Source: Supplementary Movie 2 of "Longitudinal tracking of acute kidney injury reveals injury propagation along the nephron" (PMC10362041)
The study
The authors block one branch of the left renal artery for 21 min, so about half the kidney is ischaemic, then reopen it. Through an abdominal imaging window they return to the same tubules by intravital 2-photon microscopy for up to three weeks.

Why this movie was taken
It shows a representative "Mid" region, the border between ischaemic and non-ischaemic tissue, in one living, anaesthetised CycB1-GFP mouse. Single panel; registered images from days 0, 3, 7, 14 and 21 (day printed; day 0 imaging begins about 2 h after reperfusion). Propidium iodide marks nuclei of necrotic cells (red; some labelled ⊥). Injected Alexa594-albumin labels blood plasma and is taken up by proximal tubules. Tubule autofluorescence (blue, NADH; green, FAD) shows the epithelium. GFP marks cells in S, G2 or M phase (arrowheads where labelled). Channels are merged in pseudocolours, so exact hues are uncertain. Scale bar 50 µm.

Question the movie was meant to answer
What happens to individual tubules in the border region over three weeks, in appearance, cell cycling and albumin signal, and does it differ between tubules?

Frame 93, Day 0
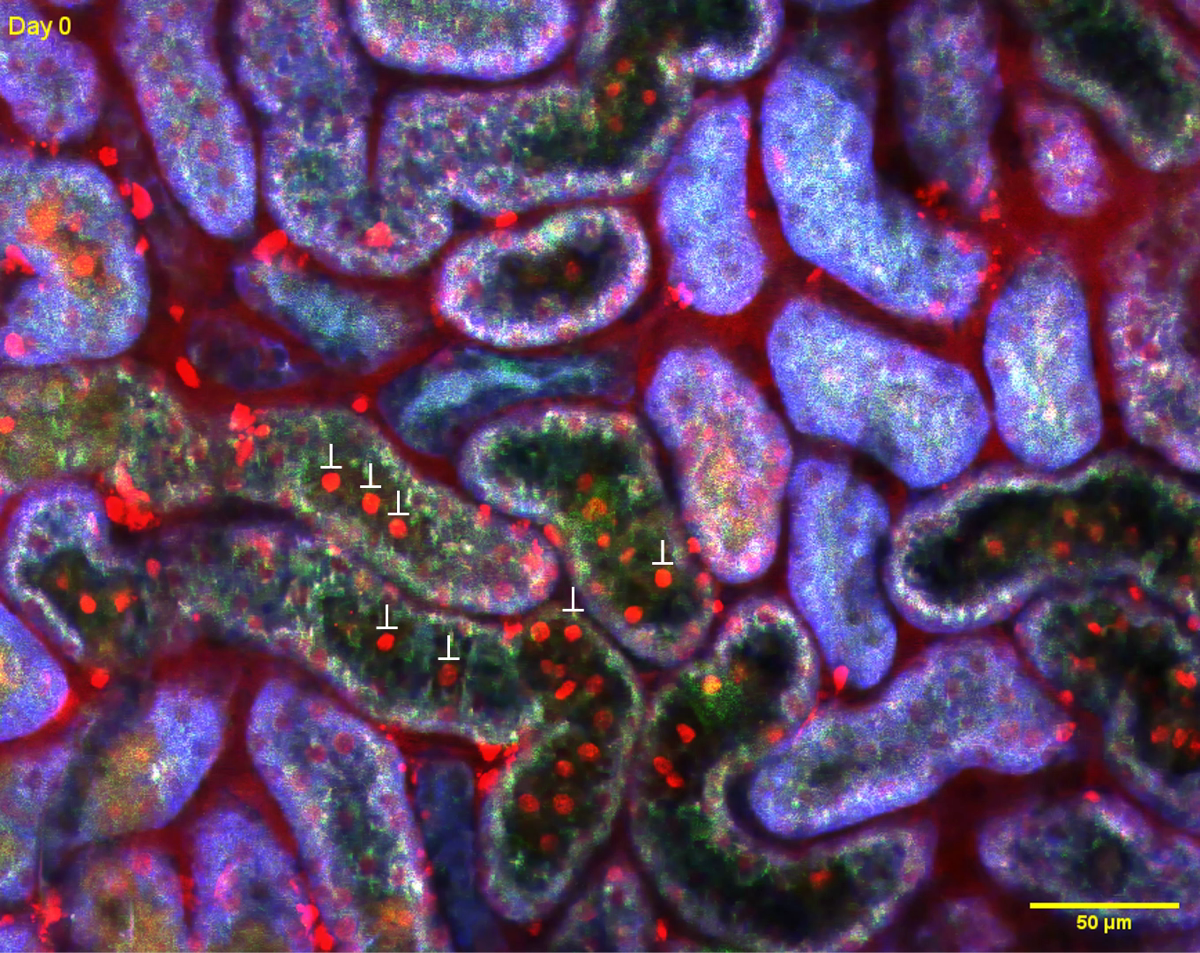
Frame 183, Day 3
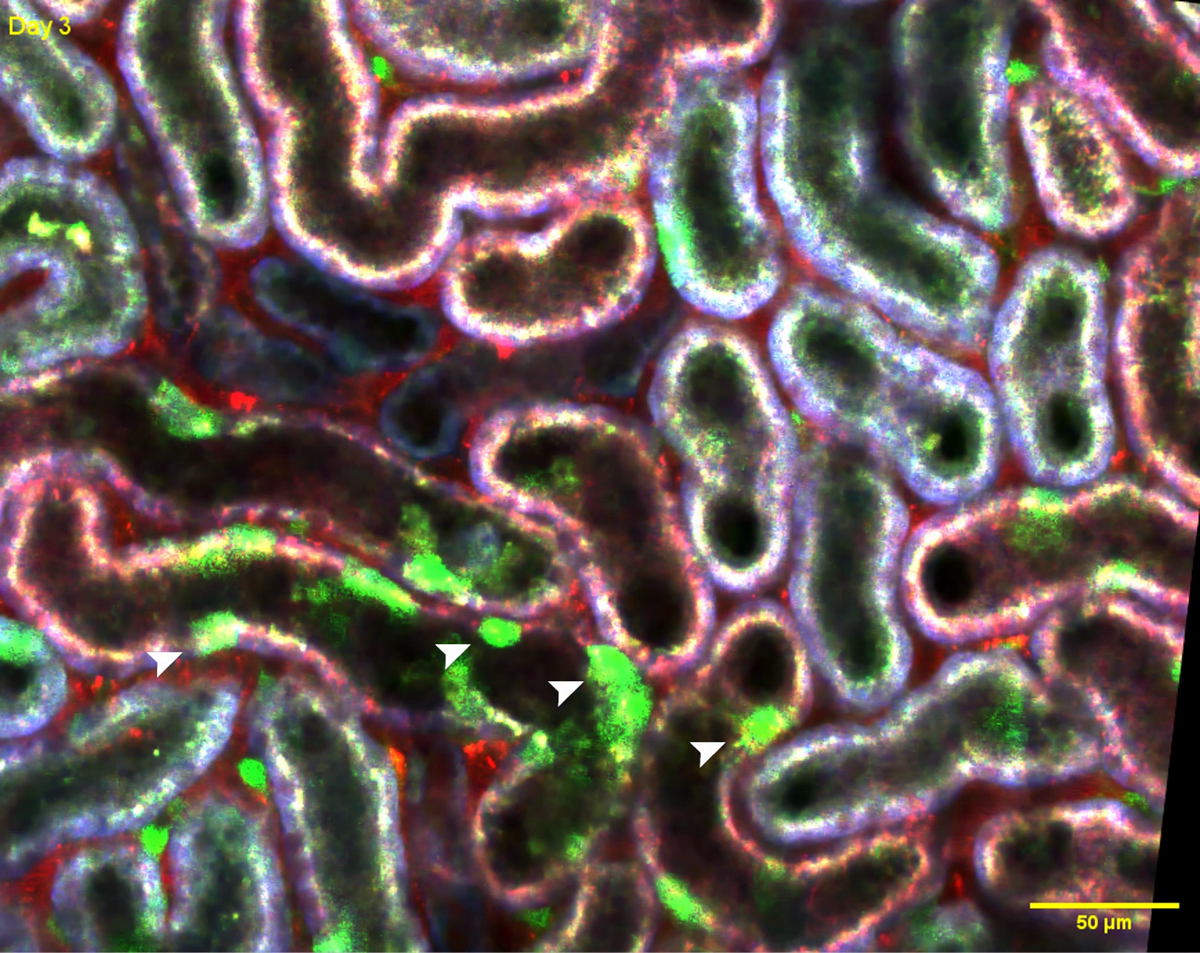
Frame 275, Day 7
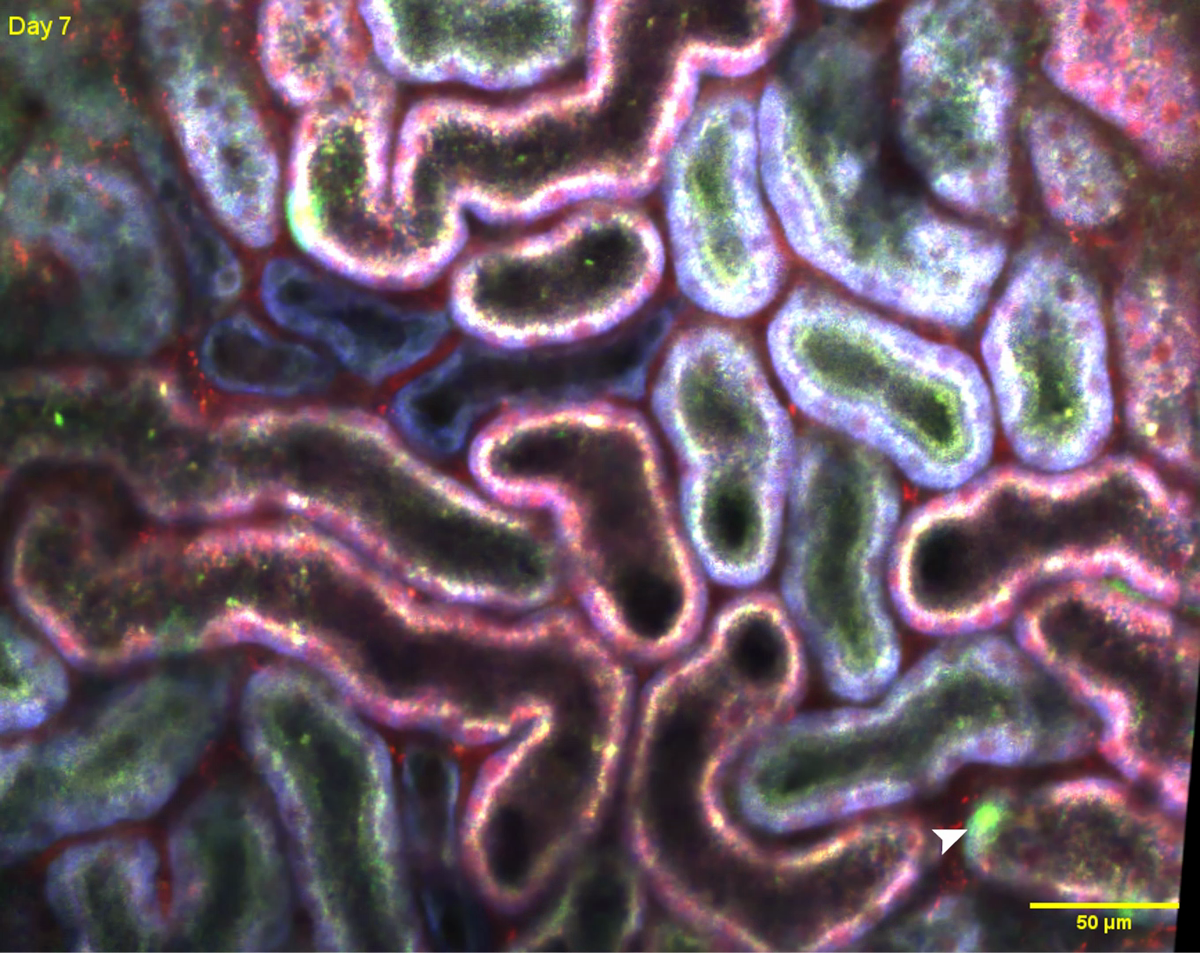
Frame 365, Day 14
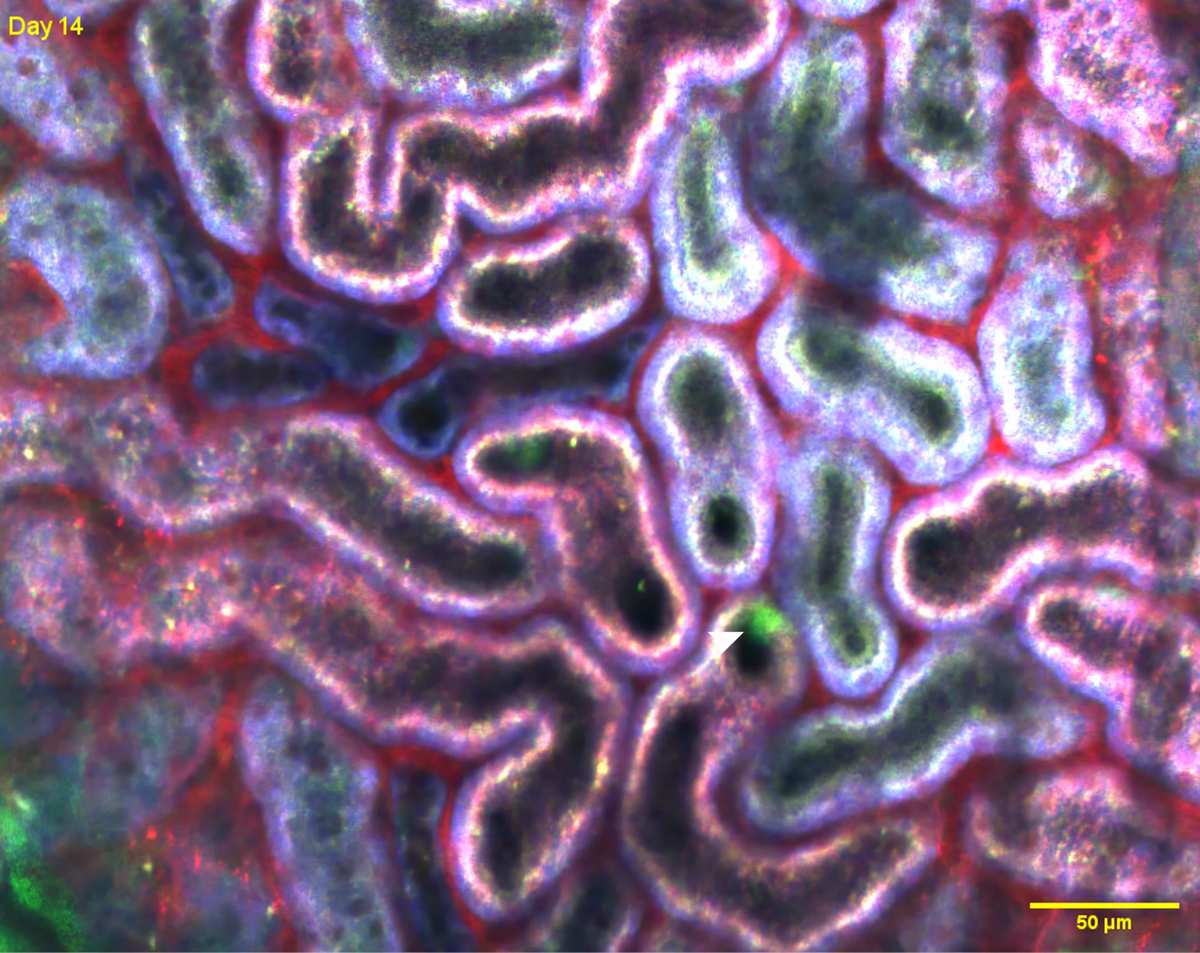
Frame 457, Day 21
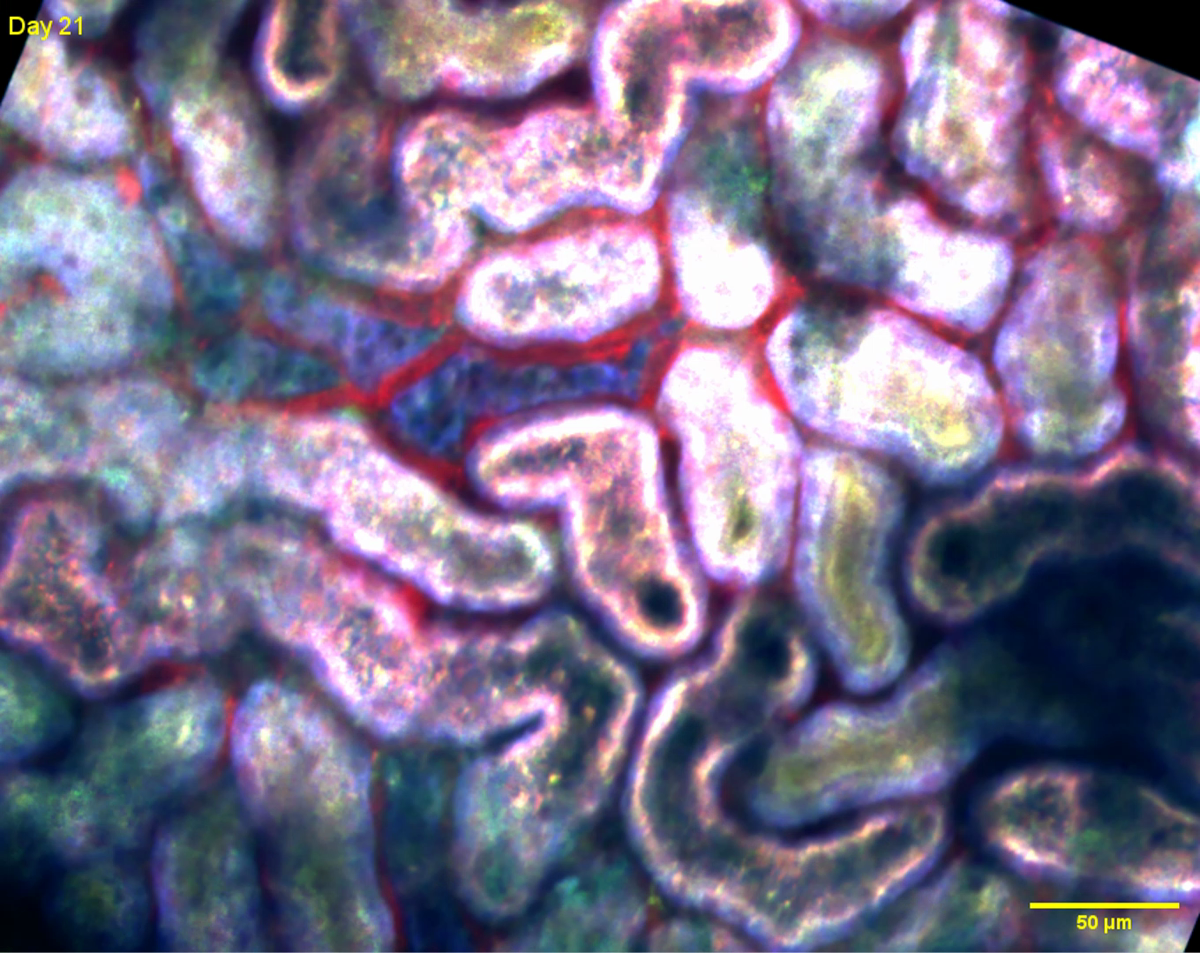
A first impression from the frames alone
Wall texture two hours after reperfusion may predict the later albumin-like band better than necrosis does. Seen: on day 0 the upper bent tubule and the necrotic tubules have grey, coarsely speckled, NADH-poor walls, while the preserved tubules are smooth and NADH-rich. On days 3-14 the speckled tubules, including the upper one with only a small group of necrotic nuclei and little cycling, carry the strong luminal band. The two classes therefore seem to exist before repair. Known: S1 and later proximal segments differ in albumin uptake and autofluorescence. Inference: the granules could be endocytic vesicles or lysosomes of an albumin-avid segment, or an early sublethal mitochondrial injury state. Either reading argues against the band being acquired only by regeneration.

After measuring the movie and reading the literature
Early wall texture mostly marks kidney tubule segment
In one field, the eight tubules with dim, speckled walls two hours after blood flow returned later took up albumin strongly, most likely because they are the first proximal segment, which normally does so; that texture predicts better than cell death was not shown.

Two hours after reperfusion this border field holds two kinds of proximal tubule: dim, speckled ones, mostly with open lumens, and smooth, bright-blue ones with mostly closed lumens. By days 3 to 14 the first kind carries a pink-white luminal band. The reader saw this correctly: speckle relative to brightness separates 8 banded from 12 non-banded tubules with AUC 0.99, though s8 is speckled without a band.

The claim that texture predicts better than necrosis does not stand firmly. PI count gives AUC 0.91 and density 0.82, but the bootstrap interval for speckle minus count includes zero, and without one tubule, s5, the count reaches 0.98. Partial correlation favours speckle (0.80 against 0.16), in one unblinded field. Un-normalised speckle falls to 0.79, the level of pixel noise, and too few tubules overlap in brightness to match them. Dimness is the stronger part of the appearance.

What could link the day 0 look to the band? The band is the normal albumin uptake of the first proximal segment, S1. In labelled uninjured kidneys S1 already has an open lumen and bright band, while S2 is smooth and mostly closed. S1 also suffers more necrosis, and PI-positive cells lose blue signal, read as NADH depletion. Segment would thus produce both the injured look and the later band. No tubule in this movie is labelled and there is no image before ischaemia, so this is inference.

Movie 1 is the available test. Five banded and five non-banded tubules, with little necrosis, show no reliable speckle difference (AUC 0.68, p = 0.42; 0.44-0.84 on shifting ROIs), and the banded ones are if anything brighter in blue. Their day 0 red/blue already leans higher (AUC 0.92, p = 0.03, up to 0.10 on shifting). So the texture is not a reliable standing sign of albumin-avid tubules, though ten tubules cannot exclude a small effect. The green/blue ratio agrees: higher in banded tubules on day 0, opposite to the paper's S1 at 24 h, then indistinguishable on days 7 and 14 (p = 0.62, 0.16). Movie 3 could not test it.

The reader's conclusion that the band is not made only by regeneration is supported, but the paper already shows it: uninjured S1 keeps albumin uptake and recovering S1 regains it by day 7. Granules versus mitochondria cannot be settled in merged, clipped images. One limb of one tubule, dim without visible dead nuclei, hints at non-lethal injury; depth could explain it. A correct observation with an ordinary cause.

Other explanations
1. Sublethal mitochondrial injury alone, independent of segment, predicts the band (about 5%). For: left limb of A is dim and speckled without PI-positive nuclei. Against: bands without this texture in Movie 1; bands in uninjured S1. As an addition to S1 identity it stays open.

2. Speckle is S1 endocytic vesicles or lysosomes (about 15% as main source; compatible with the best explanation). For: S1 has the more developed endocytic-lysosomal system. Against: speckle AUC only 0.44-0.84 in Movie 1, never significant, which does not exclude it.

3. Optical or display effect (about 35% as a contributor to the speckle index, under 5% as the cause of the two classes). For: un-normalised AUC 0.72-0.82, pixel noise 0.79, clipping, no usable brightness match; depth and lumen state differ. Against: the two classes are obvious in the raw blue channel.

4. Band acquired only by regeneration (under 3%). Against: healthy labelled S1 has it; uninjured S1 keeps albumin uptake.

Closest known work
Nearest: PMC10362041 (source, opened). Same field, S1/S2 split, S1 albumin band, blue loss with necrosis, recovery of S1 uptake. Left as new: only the untested per-tubule link of day 0 texture to the later band, which failed in Movie 1.

PMC9522658 (opened, passages): healthy mice, S1/S2 told apart by autofluorescence, filtered protein uptake in S1, apical vesicles condensed early and diffuse late; no ischaemia.

PMC9255719 (opened, passages): review; albumin uptake especially S1, richer endocytic-lysosomal system and distinct autofluorescence; no early-texture predictor in those passages.

Schuh 2018 (PMC6218873): not opened; citation only.

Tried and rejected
First PI detector missed dim nuclei, giving 0 in tubule G; replaced by peak detection. Blue speckle rejected for clipping. A check stopped on a missing day 21 value; partial correlations redone in a check. "Texture beats necrosis" rejected as a firm claim after bootstrap and leaving out s5. "Green/blue order reverses by day 14" rejected (p = 0.16). Brightness matching failed for lack of overlap (2 against 8). Movie 3 red/blue after day 0 rejected as a band measure. Searches for early NADH or texture as predictor gave no direct match.

